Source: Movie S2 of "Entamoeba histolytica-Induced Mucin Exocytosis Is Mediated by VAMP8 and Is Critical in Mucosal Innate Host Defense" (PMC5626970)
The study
The authors ask how intestinal goblet cells release mucin when they meet the parasite Entamoeba histolytica, and test the role of the vesicle SNARE protein VAMP8, using cultured human colonic goblet-like cells (LS174T) and mice.

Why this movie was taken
It is the parasite-exposed condition; a companion movie shows untreated cells. Live LS174T cells, transiently transfected for 24 h, were infected with E. histolytica (about 0.2 amoebae per cell) and filmed on a resonant scanning confocal at 37°C. Green: pHluorin-VAMP8, a pH-sensitive GFP reporter inside the mucin granule, dim at acidic granule pH (about 5.4) and brighter near neutral pH (about 7.4). Red: mRuby2-MUC2CK, a MUC2 mucin reporter. Blue: CellMask, plasma membrane. Magenta: E. histolytica (Eh), labelled with CellTracker Blue. Single panel; the printed white arrow is not explained. Imaging lasted up to 40 min; no clock is printed and the frame interval is not given. Scale bar 5 µm.

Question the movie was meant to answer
In cells exposed to E. histolytica, what do the brightness and position of the VAMP8 reporter do over time, relative to the MUC2 signal and the plasma membrane?

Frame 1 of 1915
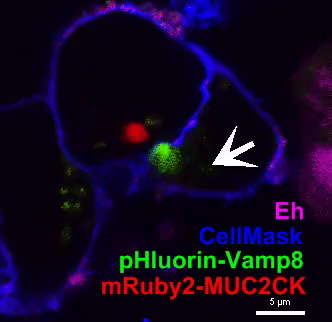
These are colonic goblet-like cells, which package the gel-forming mucin MUC2 into acidic granules and release it when granule and plasma membranes fuse. In general, a vesicle SNARE such as VAMP8 pairs with SNAREs on the target membrane to drive that fusion. Because pHluorin faces the granule interior, opening a pore to the neutral outside should brighten it, and the experiment asks whether an amoeba nearby triggers this.

At the start, CellMask outlines a rounded cell pressed against a smaller neighbour, with part of another cell alongside. E. histolytica lies just beyond the smaller cell's free edge, with no clear contact in this plane. The rounded cell holds a compact MUC2 store about 2–3 µm across, well inside its membrane. Close by, where the membranes of the two cells meet, a VAMP8 compartment about 3 µm wide already has a bright core within a weaker, grainy surround, and the two reporters barely overlap. Other VAMP8 puncta are faint, as expected for acidic granules.

The bright core could mean locally raised pH, or simply abundant reporter; one frame cannot separate these, nor show fusion. Mixed signal along the outer membranes may include mucin already at the surface, but its source is uncertain.

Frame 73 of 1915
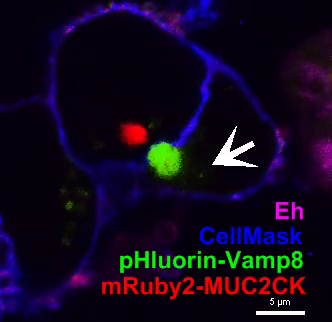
The VAMP8 compartment at the cell-cell boundary may be losing its acidity, but its brightening is partly shared with a neighbour. Reporter signal, at first strongest in a core beside the shared membrane, spreads through the grainy surround until nearly the whole body is bright, and its total rises about 2.4-fold. The compartment stays in place and widens modestly, from about 3.1 to 3.6 µm, so much of the gain is brightening within the outline. Most other VAMP8 puncta remain faint, so the change is not general to them.

The neighbouring MUC2 store, which carries almost no VAMP8 signal, also brightens by roughly 40% and widens slightly over the same frames. A focus shift that brings more of both bodies into the optical section is the simplest shared cause. The VAMP8 gain is larger, which leaves room for a fusion pore letting in neutral fluid, reduced proton pumping, or reporter arriving from other vesicles. No pore is resolved, and CellMask does not visibly fill the compartment.

The store's mucin is not visibly leaving. E. histolytica shifts slightly but still shows no contact in this plane, leaving its role as trigger unproven.

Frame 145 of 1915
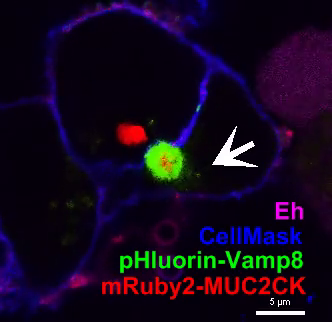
The VAMP8 compartment now shows its cargo: MUC2 signal emerges in its centre and strengthens, while bright VAMP8 forms a thick surrounding shell. This fits mucin enclosed by VAMP8 membrane, and revises my earlier view that the two reporters barely overlap. I will call it a granule, but at about 4 µm it is far larger than the roughly 1 µm mucin granules isolated from these cells (PMC4830554), so it could be several granules fused or clustered together. Neutralization could unmask some mRuby2, and ions and water entering through a pore could begin to loosen and swell condensed mucin. New mucin arriving, or the focus moving toward the body's middle, could look similar. No MUC2 spills out, so release remains unproven.

A small VAMP8 spot appears on the shared membrane and persists, perhaps a separate docked or fused vesicle. The neighbouring MUC2 store stays intact.

Late in the interval, a rounded part of E. histolytica comes up against or very near the smaller cell's free edge, close to a growing MUC2-positive surface patch. The granule had brightened before this approach, so contact here did not start it; contact elsewhere or secreted amoebic factors could have. In other work, soluble amoebic products caused only modest mucin secretion from these cells (PMC4830554).

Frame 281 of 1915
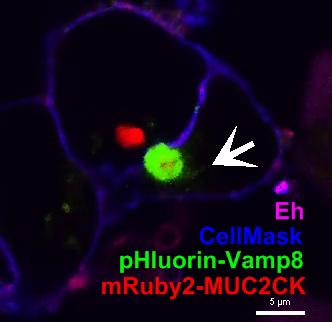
The VAMP8 granule now holds a plateau: its shell stays bright and about 4 µm wide at the cell-cell boundary, so its lumen is probably still near neutral. If a fusion pore opened, the granule has not collapsed into the plasma membrane. Its MUC2 core stops strengthening and becomes smaller and patchier as VAMP8 signal closes in around it. Slow mucin loosening or loss could do this, but so could a small focus shift or bleaching, and no MUC2 plume appears outside. The neighbouring MUC2 store remains compact.

The small VAMP8 spot persists on the shared membrane, though fainter by the end, and does not spread along it.

E. histolytica withdraws from the smaller cell, yet the granule stays bright, so continued closeness in this plane is not needed to sustain the signal. The nearby MUC2 surface patch also stops growing and dims slightly. A small body with mixed label settles outside the cell's free edge; it could be membrane, mucus or amoebic material.

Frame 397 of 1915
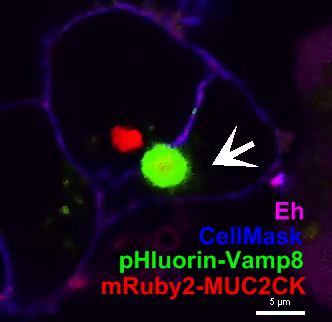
The VAMP8 granule leaves its plateau and looks larger. Its diameter goes from about 4 to nearly 5 µm and its total signal rises by more than half, almost all in the last third of the interval, while its lobed edge becomes smooth and round. VAMP8 signal also fills the former MUC2-rich centre, leaving only a faint mixed core. Water and ions entering as mucin unfolds could round up a granule this way, as could other vesicles fusing with it.

Yet the neighbouring MUC2 store, which has almost no VAMP8 signal, widens by about a tenth and brightens in exactly the same frames. Two separate bodies changing in step suggest that the optical section has moved toward a wider level of both, so true swelling is possible rather than probable. The granule's larger gain may still include some.

No MUC2 appears outside the granule, so the fading core could mean dilution, or masking by VAMP8 signal, rather than secretion. The small VAMP8 spot on the shared membrane persists without spreading.

E. histolytica extends back toward the smaller cell, leaving a gap in this plane. The small mixed-label body shifts along the free edge and briefly touches it.

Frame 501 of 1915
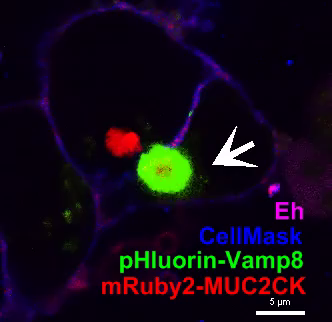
The VAMP8 granule keeps widening, from nearly 5 to about 5.6 µm, with most of the gain early and only slow growth later. A swelling mucin matrix nearing its limit would slow like this, and vesicles fusing with the granule could add membrane. However, the neighbouring MUC2 store follows the same schedule, widening by about a tenth and also slowing, and CellMask becomes less crisp by the end. A focus shift that brings wider levels of both bodies into view therefore remains at least as likely as swelling.

The faint MUC2 core becomes more distinct again midway and persists, which argues against its earlier fading being complete or irreversible mucin loss. No MUC2 spreads outside, and the granule stays at the cell-cell boundary as a bright, unflattened body. VAMP8 has therefore not visibly dispersed into the plasma membrane, and the small membrane spot also stays put.

Late on, a rounded part of E. histolytica comes within about 1 µm of the smaller cell's free edge and reaches the MUC2-positive surface patch there. The granule's growth is already slowing by then, so this approach did not drive it.

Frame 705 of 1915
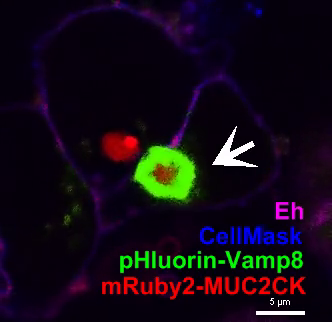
The VAMP8 granule still retains its mucin: the MUC2 core re-emerges, growing steadily from about 1.5 to 2.5 µm across as VAMP8 signal clears from the centre. The earlier fading was therefore probably masking or focus, not lasting secretion. The granule enlarges slowly to about 6 µm and becomes angular, which uniform swelling alone would not predict; vesicles adding membrane or pressure from neighbouring structures could contribute. Its VAMP8 shell is well over 1 µm thick, too thick for one limiting membrane, so it may include clustered vesicles or folded membrane, widened by saturation.

The neighbouring MUC2 store separates into a dimmer, slightly larger body and a small bright lobe. Its mucin may be loosening unevenly, although bleaching or a focus change could also expose this difference.

E. histolytica fades from beside the smaller cell, and the mixed-label body disappears, yet the granule stays bright. Near the cells' outer junction, the rounded cell's edge indents beside a faint CellMask-lined bleb or vesicle. No MUC2 plume appears, and the shared-membrane VAMP8 spot fades without visibly spreading.

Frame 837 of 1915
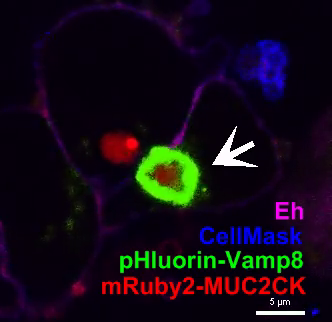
The VAMP8 granule keeps its mucin while its interior opens up. Its outline grows only slightly, to a little over 6 µm, but the VAMP8-poor centre widens from about 2.6 to 3.4 µm, mostly late in the interval, and the shell thins somewhat. The MUC2 core becomes easier to distinguish, with a dim zone between it and the shell. Fluid accumulating around partly loosened mucin could explain this, as could a focal plane nearer the granule's middle. No MUC2 plume appears, so full emptying is not seen. VAMP8 signal stays strong, consistent with a lumen still near neutral.

Small VAMP8 puncta appear beside the granule in the smaller cell, possibly vesicles that could fuse with it, but no fusion is seen. The VAMP8 spot on the shared membrane flickers and then fades to a trace without spreading, so it was not a lasting fusion site in this plane. The separate MUC2 store keeps its size but dims.

A lobed, CellMask-rich body arrives outside the smaller cell at the end. It lacks clear E. histolytica label and is probably a drifting membrane fragment, though an amoebic part that took up dye is possible. The granule was already changing.

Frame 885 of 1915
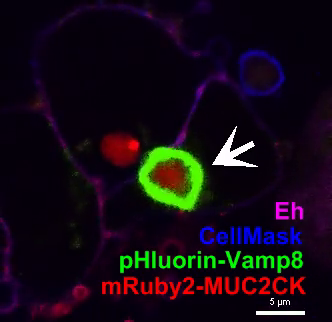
The VAMP8 granule continues to open up inside without emptying. Its outline stays near 6.5 µm, but the VAMP8-poor centre widens quickly, from about 3.4 to over 4 µm, and MUC2 fills more of it, while the shell thins and smooths. Mucin loosening into a hydrated lumen would fit, as would a focal plane drifting toward the granule's middle. The shell stays bright, so the lumen is probably still near neutral. No MUC2 plume leaves, and the VAMP8 spot beside the granule fades without visible fusion.

The body outside the smaller cell now looks less like a membrane fragment: its lobes give way to a smooth, closed CellMask rim about 4.5 µm across with a faint interior. It may be a shed bleb or dying-cell remnant, rolling or settling through focus. It lacks clear E. histolytica label.

MUC2-positive material, partly ring-shaped, builds up along the lower outer edge of the cell alongside. Fainter MUC2 signal also begins to appear on the smaller cell's lower membrane, directly beneath the granule. That position would suit mucin leaving the granule, but the much stronger deposit lies far from it, so outside mucus entering the focal plane explains both more simply.

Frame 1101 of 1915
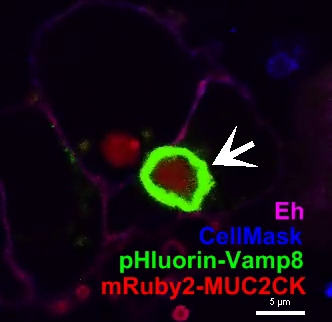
The VAMP8 granule keeps expanding slowly while holding its mucin. Its long axis goes from about 7.6 to 8.0 µm, mostly in the first half of the interval; a rough-edged bulge into the smaller cell then forms late, without lengthening it much. Faint VAMP8 puncta flicker beside the granule, so local vesicle addition is plausible, but no merger is caught; a focus shift or outward deformation could also produce the bulge.

Inside, MUC2 becomes dimmer and more even across a cavity nearly 5 µm wide, as expected if mucin disperses in a hydrated lumen, though bleaching may contribute: the separate MUC2 store dims too without changing size. VAMP8 stays bright, so neutral pH probably persists.

MUC2 signal strengthens along the smaller cell's lower membrane directly beneath the granule, peaking mid-interval. No stream connects it to the lumen, and the distant deposit along the cell alongside peaks and shrinks at about the same time, so mucus moving through focus is likelier than release here. MUC2 along the shared membrane does not rise; it only stands out as CellMask fades.

A second VAMP8 site appears: a cluster about 1 µm wide brightens on the membrane between the rounded cell and the cell alongside, and stays. It could be docked or fused vesicles. E. histolytica remains a faint haze without visible contact.

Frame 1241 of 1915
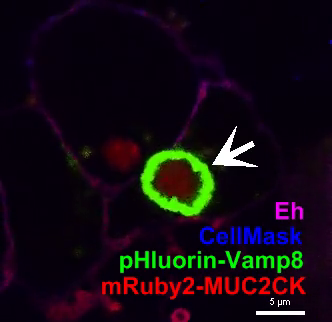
The VAMP8 granule pauses in its growth and rounds up, still holding its mucin. The rough bulge toward the smaller cell smooths out early while the long axis stays near 8 µm, so my earlier suggestion of local vesicle addition there is weakened. Membrane relaxing under pressure from hydrated contents would fit, as would a small focus change. The VAMP8 shell stays bright, consistent with a lumen still near neutral. Small VAMP8-positive knobs project inward from it and persist, perhaps membrane folds or recently merged vesicles, though no merger is seen.

Inside, MUC2 stays spread across the roughly 5 µm cavity but dims. The separate MUC2 store dims too and looks slightly smaller, so bleaching or focus drift probably accounts for much of this, and no MUC2 plume leaves the granule.

MUC2-positive material gathers again into an irregular patch along the lower edge of the cell alongside, and the deposit on the membrane beneath the granule strengthens with it. Rising together, the two probably reflect mucus coming into focus rather than this granule emptying. The VAMP8 cluster on the membrane between the rounded cell and the cell alongside dims but persists. E. histolytica remains a shifting haze without visible contact.

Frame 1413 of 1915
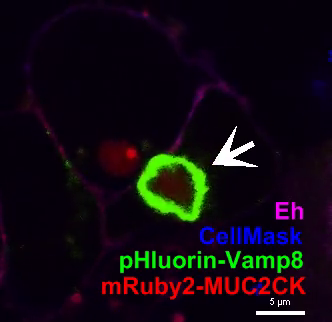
The VAMP8 granule stops holding its round form and becomes angular. One side flattens and dents while the end toward the smaller cell's lower edge draws into a blunt point, gradually until mid-interval and more clearly afterward. Its long axis stays near 8 µm, while the cavity shrinks only slightly, from about 5.0 to 4.7 µm across on average. Falling internal pressure through slow fluid loss could do this, as could squeezing by the cytoskeleton: in lung secretory cells, actomyosin coats compress large fused granules (PMC4359923). Neither is resolved here.

A focus shift is a strong alternative. Around mid-interval, as the granule changes shape, the MUC2 patch on the cell alongside and the deposit beneath the granule vanish together, and the separate MUC2 store widens and regains its bright lobe. That lobe's earlier fading was therefore probably focus as well as bleaching. MUC2 inside the granule dims further without a visible plume, and MUC2 along the shared membrane dims too.

VAMP8 stays bright around the lumen, consistent with persistent near-neutral pH. Small VAMP8 puncta come and go beside it, possibly mobile vesicles, but none visibly merges. E. histolytica remains a faint haze without visible contact.

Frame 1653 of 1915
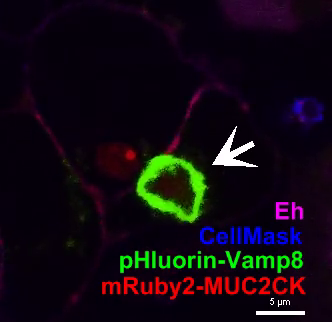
The VAMP8 granule settles into its angular shape rather than collapsing further. Its long axis stays near 7.9 µm, and the dented side, blunt point and roughly triangular cavity all persist, with only a slight loss of area. That argues against rapid fluid loss or active squeezing to empty it; membrane, contents and surroundings may have reached a mechanical balance. The shell remains by far the brightest VAMP8 signal but dims by nearly a tenth, and its saturated part shrinks by about two-fifths. CellMask fades by about as much, so bleaching can explain this; slight reacidification cannot be excluded. A VAMP8 punctum appears briefly beside the granule, with no visible merger.

MUC2 inside dims a little more, while along the shared membrane its signal rises by about a quarter as CellMask fades. Fading CellMask alone therefore cannot explain its prominence. Mucin reaching the cell surface could, but so could a focus change, and no route from the granule is visible.

A rounded E. histolytica body enters, leaves and returns beyond the rounded cell, several micrometres away, without altering the granule. A CellMask-rimmed vesicle or cell fragment about 3 µm wide drifts outside the smaller cell without touching it.

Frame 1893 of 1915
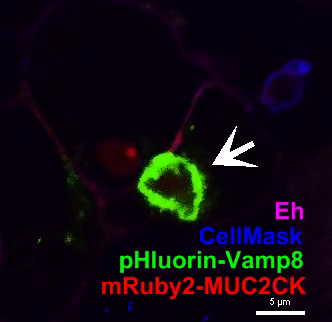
The VAMP8 granule stays in mechanical balance and ends the filmed period still intact. Its long axis remains near 7.8 µm and its cavity stays roughly triangular, while the point toward the smaller cell's lower edge becomes slightly blunter. The shell dims only slightly, as bleaching would do, and gives no clear sign of reacidification, collapse or VAMP8 spreading into the plasma membrane. Lasting neutralization without flattening would fit a granule held open by a narrow pore, or one that lost its proton gradient without fusing; the movie cannot separate these.

MUC2 inside remains faint, with no plume. Mucin signal along the shared membrane dims again, so its earlier prominence does not show continuing delivery. Small VAMP8 puncta appear in the smaller cell and the cell alongside, where a cluster still sits against the membrane facing the rounded cell, without visible merger.

E. histolytica comes and goes beyond the cells without altering the granule. The CellMask-rimmed body alternates between a smooth ring and a lobed cluster, so it is probably tumbling, attached blebs or a dead-cell remnant rather than a single vesicle.

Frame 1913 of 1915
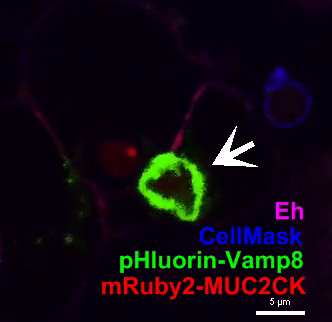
The VAMP8 granule does not visibly change over these last frames: it remains bright and about 7 µm across at the cell-cell boundary, with faint MUC2 in its triangular cavity and no plume. The balance therefore holds to the end. A VAMP8 punctum beside the shared membrane in the smaller cell vanishes at once and only a faint trace returns, which fits a mobile vesicle crossing the focal plane better than fusion, since the membrane next to it does not brighten.

Outside, the CellMask-rimmed body keeps a closed ring nearly 5 µm wide with one small lobe, which swings around it as the body drifts. This refines my last note: it is probably a single rotating vesicle or dead-cell remnant carrying a bleb. Its faint interior signal does not establish mucin cargo.

E. histolytica is only haze, without visible contact. Across the movie, VAMP8 brightened early and its granule enlarged in place, but mucin release and direct amoebic triggering were never seen.

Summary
Goblet cells store MUC2 in acidic granules, and VAMP8 can drive those granules to fuse. pHluorin-VAMP8 brightens when the lumen neutralizes. With no clock printed, times are frame numbers within a recording of at most 40 min. At frame 1, a VAMP8 compartment about 3 µm wide with a bright core sat where two cells meet. By frame 73 the signal filled it, with modest widening to about 3.6 µm. A MUC2 core appeared inside a VAMP8 shell by frame 145, was obscured around 397 and was clear again by 705–837, as the compartment passed 6 µm. Its long axis reached about 8 µm near frame 1101, and its MUC2 became more even and dimmer. It turned angular by 1413 and stayed so. A neighbouring MUC2 store with almost no VAMP8 brightened and widened in the same two bursts (frames 1–100 and 365–500), so focus drift probably explains part of both. A second, small VAMP8 cluster appeared on another cell boundary by 933. E. histolytica came within about 1 µm of the smaller cell but was never clearly seen to touch it.

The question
Partly. The VAMP8 reporter brightened early (frames 1–145), again at 365–600, then stayed bright to frame 1913 with slight late dimming. It remained at one cell-cell boundary, as a shell around MUC2 (145, 837, 1413). Apart from small spots on two boundaries, it did not spread into the CellMask-labelled membrane. No MUC2 plume appeared; MUC2 deposits beneath the compartment (885–1313) rose and fell with a distant patch, so they do not show release. Lasting neutralization is possible, but no pore or secretion is shown. The fading of MUC2 inside is ambiguous, because the store and CellMask also dimmed. In the untreated companion movie, VAMP8 lies in many small bodies, largely overlapping MUC2, and only dims; no such compartment forms. That fits a parasite effect on VAMP8 position, but one field each, with different frame counts, cannot prove it.

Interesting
First, the compartment changed from a small solid disc to a wide ring with a MUC2 centre. Real growth would need several times more membrane, perhaps from fusing vesicles; an optical section moving from the cap of a large sphere to its middle would look the same. The store's matching changes make the second a serious rival. Fast z-stacks at lower gain would separate them.

Second, two MUC2 bodies side by side differed: one had a bright VAMP8 shell, the other almost no VAMP8 signal. The second may be acidic, or may lack VAMP8. The difference is clear, its cause unknown. Ammonium chloride should reveal hidden pHluorin, and VAMP8 antibody staining would show total protein.

Third, the compartment is far larger than the roughly 1 µm mucin granules of these cells (PMC4830554), and stayed bright without flattening. It could be a compound fused granule, a gathering of VAMP8 vesicles, a closed neutral vacuole or a lumen between cells; I cannot rank these. Impermeant fluorescent dextran would show whether it opens outside, brief extracellular acid whether its pHluorin is exposed, and electron microscopy its membranes.

